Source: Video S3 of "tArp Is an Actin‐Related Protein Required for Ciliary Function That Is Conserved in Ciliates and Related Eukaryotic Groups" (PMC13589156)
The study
The authors look at which eukaryotes have tArp, an actin-related protein earlier found in the cilia of the ciliate Tetrahymena thermophila, and examine Tetrahymena cells in which the tARP gene has been disrupted.

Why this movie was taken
It is one of a set of high-speed recordings of somatic cilia, made in the same way for wild type (B2086), two tARP knockout strains (KO#1 and KO#2), and two axonemal dynein mutants (DYH6 KO6 and OAD1 C11). According to its caption this file is tARP KO#2, one of two strains made by germline gene knockout; no label in the frames confirms the strain. Single panel, transmitted light, grey scale, no fluorescent marker. Cells were cultured at 30°C in SPP medium and filmed with a 20× objective at 2,000 frames per second. If every recorded frame was kept, frames are 0.5 ms apart and the 200 frames cover about 0.1 s; this is not stated. No clock or scale bar.

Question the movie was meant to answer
How do the somatic cilia beat in a cell lacking tArp, in rate and in the angle of the effective stroke, compared with wild type and the dynein mutants?

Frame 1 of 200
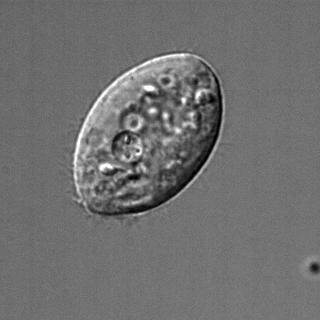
This is a single *Tetrahymena* cell, a ciliate that swims and feeds with hundreds of motile cilia set in longitudinal rows in its cortex. Each somatic cilium is driven by axonemal dyneins that slide doublet microtubules past one another; the axoneme turns that sliding into bending. A fast, fairly straight effective stroke pushes water toward the cell's rear, and a curved recovery stroke brings the cilium back close to the surface. In *Tetrahymena* and other ciliates, outer-arm dyneins mainly set beat rate and force, while inner arms shape the bend. The caption says this cell lacks tArp, a ciliary actin-related protein, so the question is whether its loss changes beat rate or the angle swept in the effective stroke.

The cell looks intact: the cortex is smooth and the cytoplasm holds vesicles, including a large round one with particles inside, probably a food vacuole. Fine cilia project around the margin, clearest at the narrow lower end and along its adjoining flanks, so losing tArp has not prevented cilia from forming. The banded structures inside that end may be the oral apparatus, which would make it anterior, but this is tentative. One frame cannot show whether these cilia are beating, or how fast.

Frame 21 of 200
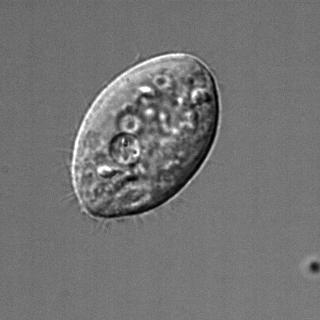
The cilia are beating and the cell is being carried forward. Around the margin they change posture within a few frames: at the narrow end, short, blurred cilia give way to longer, separate ones standing out from the cortex. The place where cilia project most clearly also shifts, from near the broad pole to the adjoining flank. That fits neighbouring rows beating out of phase, as in a metachronal wave, but different cilia moving in and out of focus could look similar.

The cell moves about 1.3% of its length toward its narrow end, slips sideways by a little over half as much and turns by almost 2°, while the nearby particle drifts much less and roughly the opposite way, so this is swimming rather than bulk drift. The direction strengthens the reading of the narrow end as anterior. The vacuoles keep their arrangement, as expected for a stiff cortex carrying its contents along.

Dynein-driven bending therefore persists without tArp. The interval, probably 10 ms, shows no cilium clearly enough through a full cycle to give beat rate or stroke angle.

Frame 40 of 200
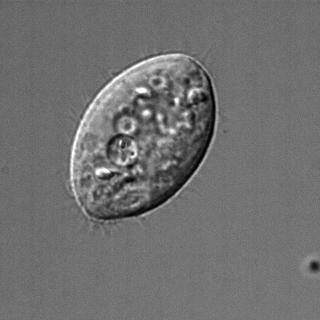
The cell keeps swimming obliquely, narrow end leading, at about the same pace, so its cilia are still driving water rearward without tArp. It advances another 1.2% of its length, with sideslip more than half as large, while the nearby particle again drifts only slightly and roughly the opposite way. The body turns by a further 1.4°; almost all the sideways swing is at the rear, and the front hardly leaves its line. If frames are 0.5 ms apart, the forward pace is about 1.3 body lengths per second. Freely swimming wild-type *Tetrahymena* go several times faster, about 400 µm per second in one study [PMC9776847], but confinement under a coverslip could slow this cell, so speed alone does not reveal a defect.

Cilia now stand out along the flank toward the broad pole and around the pole itself, where few showed before, while those on the flank beside the narrow end have become less distinct. Different stretches of cortex are therefore probably at different beat phases, as metachronal coordination would produce, though focus still contributes. Wild-type beats typically last tens of milliseconds, so this interval likely covers only part of one cycle, and no stroke angle can be read.

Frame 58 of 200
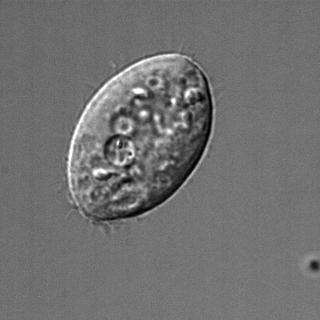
The cilia keep changing posture as the cell glides on. At the narrow end, cilia that stood out singly gather into bent, overlapping tufts, while longer ones become visible on the flank just beside it. Around the broad pole and the flank below it, different cilia now stand out; on the opposite flank one rises from a folded arch close to the cortex until it stands almost upright, which is how a cilium should pass from recovery into the next effective stroke. These changes build over several frames, so they probably reflect bends travelling along axonemes and neighbouring cilia reaching different beat phases. No single cilium can be followed back to its starting posture, so rate and stroke angle remain unread.

The cell moves about 1.5% of its length, but more obliquely than before, sideways about as much as forward, while the particle drifts by less than a third of that. Only part of this movement is forward progress, at about one body length per second if frames are 0.5 ms apart. *Tetrahymena* normally swims along a helix, which could produce such sideslip, as could uneven thrust between its sides. The vacuoles barely rearrange, so there is little rolling over this interval.

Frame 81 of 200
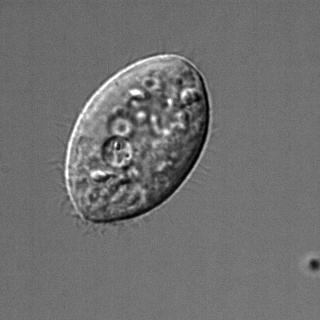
The cilia continue cycling through their beat, and neighbouring ones appear to be at similar phases. On the flank running back from the narrow end, a group now stands out nearly parallel and roughly perpendicular to the cortex, farther back than those seen there before; at least one of them first appears end-on at the surface and then extends. The opposite flank has gained a similar fringe, while the bent tufts at the narrow end have given way to shorter, less distinct cilia. This fits metachronal coordination persisting without tArp, but wave direction is not yet established.

In the last few frames the cilia on the flank just behind the narrow end begin to repeat the postures they had at the start of the recording, 72 to 74 frames earlier. That is a first hint of the beat period, about 36 ms if frames are 0.5 ms apart, though only a few frames overlap so far.

The cell advances about 1.3% of its length, with less sideslip than before, or just over one body length per second if frames are 0.5 ms apart. The banded structures at the narrow end change outline while the nearby vacuoles hold their arrangement. Beating oral membranelles could do this, strengthening the oral apparatus reading, though a slight tilt or focus change is also possible.

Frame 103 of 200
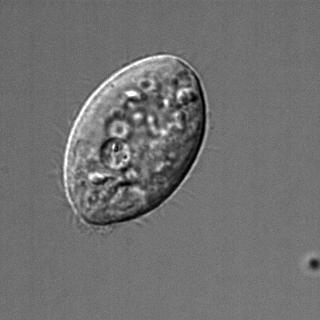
The cilia are now well into a second beat, and the first complete sweeps can be followed. On the flank running back from the narrow end, the cilia that stood nearly upright lean progressively toward the rear, one of them by about 30° at frame 94, then lie low and curved along the cortex. That is an effective stroke passing into a recovery stroke, so the asymmetric beat survives without tArp.

Just behind the narrow end, the cilia go back through the postures of roughly 73 frames earlier, now frame after frame through the whole interval. If frames are 0.5 ms apart, this is one beat in about 36 ms, near 28 per second. At the narrow end itself, cilia stand out separately and then appear as short stubs close to the cortex; these resemble the pole around frames 27 to 34, not the tufts of frame 58, so they fit the same period.

The cell advances about 1.3% of its length, keeping its earlier pace. Its rear swings one way, two to three times as far as the front swings the other, turning the body by nearly two degrees. Uneven thrust around the cell or a helical path could cause this. The vacuoles keep their arrangement while the presumed oral bands again blur and change outline.

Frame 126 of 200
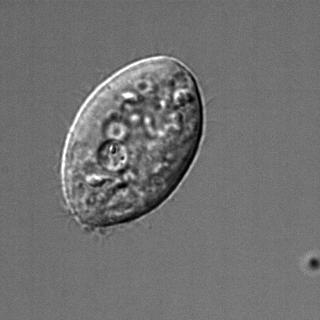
The cilia keep sweeping water rearward, and two neighbours now show the effective stroke clearly. On the flank near the broad pole, two cilia first appear end-on or tilted at the cortex, extend while leaning about 20° toward the head near frame 112, and move toward the rear. One passes through perpendicular by frame 120 and leans some 35 to 40° rearward by frame 126; the other is still almost upright. The faster one has therefore swept at least 55° in about 7 ms, if frames are 0.5 ms apart, and has not yet finished. This is only the part of the stroke lying in the image plane: in *Tetrahymena* the tip travels from the right front to the left rear [PMC12517402], so the true angle may differ. Meanwhile the fringe beside the narrow end fades, so cilia along this flank are at different phases.

At the narrow end, cilia separate and then begin to gather into bent tufts, about 72 frames after the pole looked much the same just before frame 58. The flank behind it repeats at the same interval, which supports a beat of about 36 ms.

The cell advances about 1.4% of its length with some sideslip but little turning. Its vacuoles stay in register, so thrust without tArp remains steady.

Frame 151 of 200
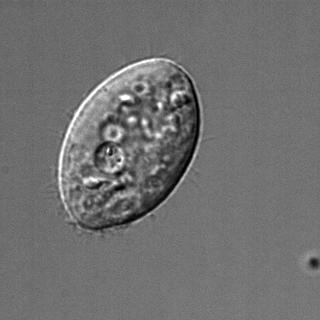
The cilia complete another round of the beat, and the active-looking stretches of cortex change places again. At the narrow end the bent tufts are fullest around frames 130 to 134, in nearly the same form as at frame 58, some 72 to 74 frames before, and then give way to a finer, shorter fringe. The tufts are thus a passing posture at one beat phase, not permanently clumped cilia.

On the flank near the broad pole, the cilium already leaning rearward drops farther, to roughly 50 to 60° from perpendicular, and sinks against the cortex; its slower neighbour follows about ten frames later. The two end similar sweeps at different times, so cilia side by side are slightly out of step. By the end thin cilia stand out farther forward on this flank, where a group also stood at frame 81, about 70 frames earlier, and others project from the pole itself. The rows therefore take turns on one shared period, as in metachronal coordination, although changes of focus also affect which cilia show.

The cell advances about 1.7% of its length with roughly 40% as much sideslip, or about 1.4 body lengths per second if frames are 0.5 ms apart. Vacuoles stay in register while the presumed oral structures sharpen into an oval, by membranelle beating or a slight tilt. Propulsion without tArp remains steady.

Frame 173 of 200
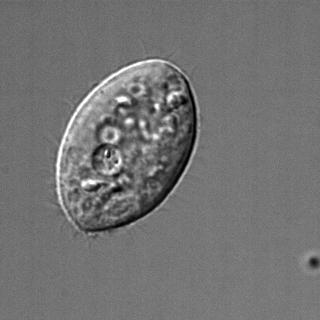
The cilia go on beating out of step around the body, and the cell keeps moving forward without tArp. On the flank where thin cilia stood out midway along, those cilia fade while a fringe becomes visible nearer the narrow end. Longer, gently curved cilia extend from the broad rear pole over the second half of the interval, and fine ones appear along the opposite flank. The fringe shift need not be a wave running forward: different rows coming into focus, or a new beat cycle starting, could look the same. The curvature of the rear cilia shows axonemal bending, but not which stroke they are in. Just behind the narrow end the postures are again those of about 71 frames earlier, so the beat keeps its period of about 36 ms.

The cell advances about 1.4% of its length, with sideslip about half as large. The rear swings sideways while the front stays almost on its line, turning the body by about one degree after the near-straight stretch since frame 113. Vacuoles stay in register, arguing against much rolling, while the presumed oral oval becomes more banded.

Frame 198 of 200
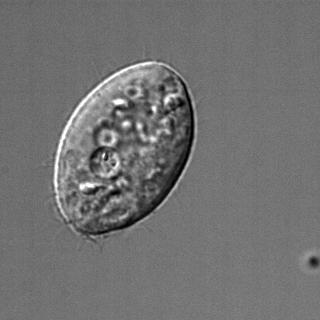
The cilia are still beating and propelling the cell as the recording nears its end. At the narrow end, cilia stand apart early in the interval, then gather into curved, overlapping tufts that persist to frame 198. These tufts resemble the earlier ones only loosely, so the cilia at the pole do not repeat exactly. On the flank just behind, however, the postures still return every 71 frames or so. On the flank near the broad pole, a few long cilia become visible midway and fade again.

The cell advances about 1.8% of its length, roughly one and a half body lengths per second if frames are 0.5 ms apart, with sideslip about a fifth as large and little turning. Vacuoles stay in register.

Overall, this cell without tArp builds motile cilia that beat about 28 times per second at the stated frame rate, with a clear rearward effective stroke and phase differences compatible with metachronal coordination, and they generate sustained forward thrust. Two clear cilia swept some 65 to 70° in the image plane. Whether rate or angle is abnormal cannot be judged from this cell alone: that needs many cilia and many cells compared with wild type.

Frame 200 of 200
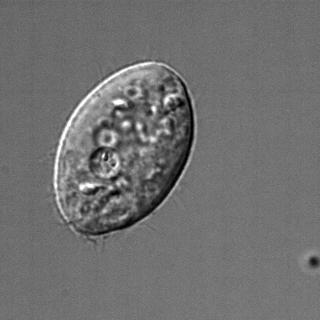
Almost nothing changes in these last two frames, probably 1 ms, which is only about a thirty-sixth of this cell's beat. The cilia at the narrow end keep their curved, overlapping posture, with one or two standing slightly more separate by the end. On the flank leading back from there, fine cilia become a little easier to see. That could be axonemes bending through a small part of their cycle, but it is scarcely larger than frame-to-frame noise, so I would not assign it to an effective or recovery stroke.

The cell body and vacuoles show no displacement visible by eye, as expected at the pace seen earlier: about one and a half body lengths per second would move the cell only around 0.15% of its length in this time. This is therefore not evidence that swimming has stopped, and the earlier conclusion stands: a cell without tArp with a regular, propulsive beat, whose rate and stroke angle need wild-type cells for comparison.

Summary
*Tetrahymena* swims when axonemal dyneins slide the doublet microtubules of its cilia, and the axoneme turns that sliding into asymmetric beats that push water rearward. In this cell, which the caption says lacks tArp, cilia project around the cortex and beat regularly for all 200 frames, about 0.1 s if frames are 0.5 ms apart.

Just behind the narrow, probably anterior, end, ciliary postures return every 70 to 74 frames, about 36 ms, so the recording holds nearly three beats. Bent tufts at the narrow end come and go with this beat, around frames 52 to 60 and again around 126 to 134; a looser tuft forms by frame 198. On the flanks, cilia rise from the cortex, sweep toward the rear, then lie low and curved. Different stretches do this at different times, compatible with metachronal coordination.

The cell advances about 13% of its length, roughly 1.3 body lengths per second, with sideslip about half as large, while turning about 9° in one direction, fastest over the first 40 frames and again around frames 81 to 110. The free particle drifts about 3% of a cell length, mostly opposite to the cell's forward movement, so passive drift does not explain the swimming.

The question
The movie answers this in part. The beat rate near the narrow end is about 28 per second, if every recorded frame was kept. The effective stroke can be followed in two neighbouring cilia near the broad pole between frames 112 and 144: from about 20° toward the head to about 45 to 50° toward the rear, some 65 to 70° in the image plane, after which they flatten further. One took about 8 ms and the other about twice as long.

In the companion recordings, also one cell each, postures repeat at about 36 per second in wild type (a weaker estimate), 38 to 39 in tARP KO#1 and 20 to 21 in OAD1 C11; no consistent period emerged for DYH6 KO6. The two tARP knockout cells thus fall on either side of wild type, so this cell's slower beat cannot be put down to losing tArp. It also swims no slower than the wild-type cell (about 1.3 against 1.1 body lengths per second), whereas both dynein-mutant cells barely advance (about 0.2). Other work reports 42 beats per second for wild type [PMC9776847]. A moderate effect on rate or angle remains possible: angles were read in two cilia, only in projection, and not compared across strains. Many cilia and cells per strain are needed.

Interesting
1. The cell turns about 9° with little visible roll. Free *Tetrahymena* roll along a right-handed helix with a pitch near 130 µm [PMC8531007], and this cell covers only about 5 µm if it is some 35 µm long [PMC4719566], so little roll is expected and the turn could be a short piece of such a helix; uneven thrust is an alternative. I am confident of the turn, but not of its cause or any link to tArp. Longer recordings of many cells in deep and shallow chambers would test this.

2. Specks inside the large, probable food vacuole shift slightly over the recording, more than a neighbouring vacuole changes, while its outline stays round. Brownian movement in a fluid lumen could do this, as could small focus changes. My confidence is moderate. Feeding beads of known size and tracking them at fixed focus would separate these.

3. The presumed oral structures change far more than the cytoplasm beside them, mainly in one excursion from bands toward a different outline between about frames 75 and 125, returning by about frame 140. This is slower than the somatic beat and does not clearly follow its period, so a slight tilt or focus change is as likely as beating oral membranelles. My confidence is low. High-speed imaging focused on the oral apparatus, plus bead-uptake rates in knockout and wild type, would test it.

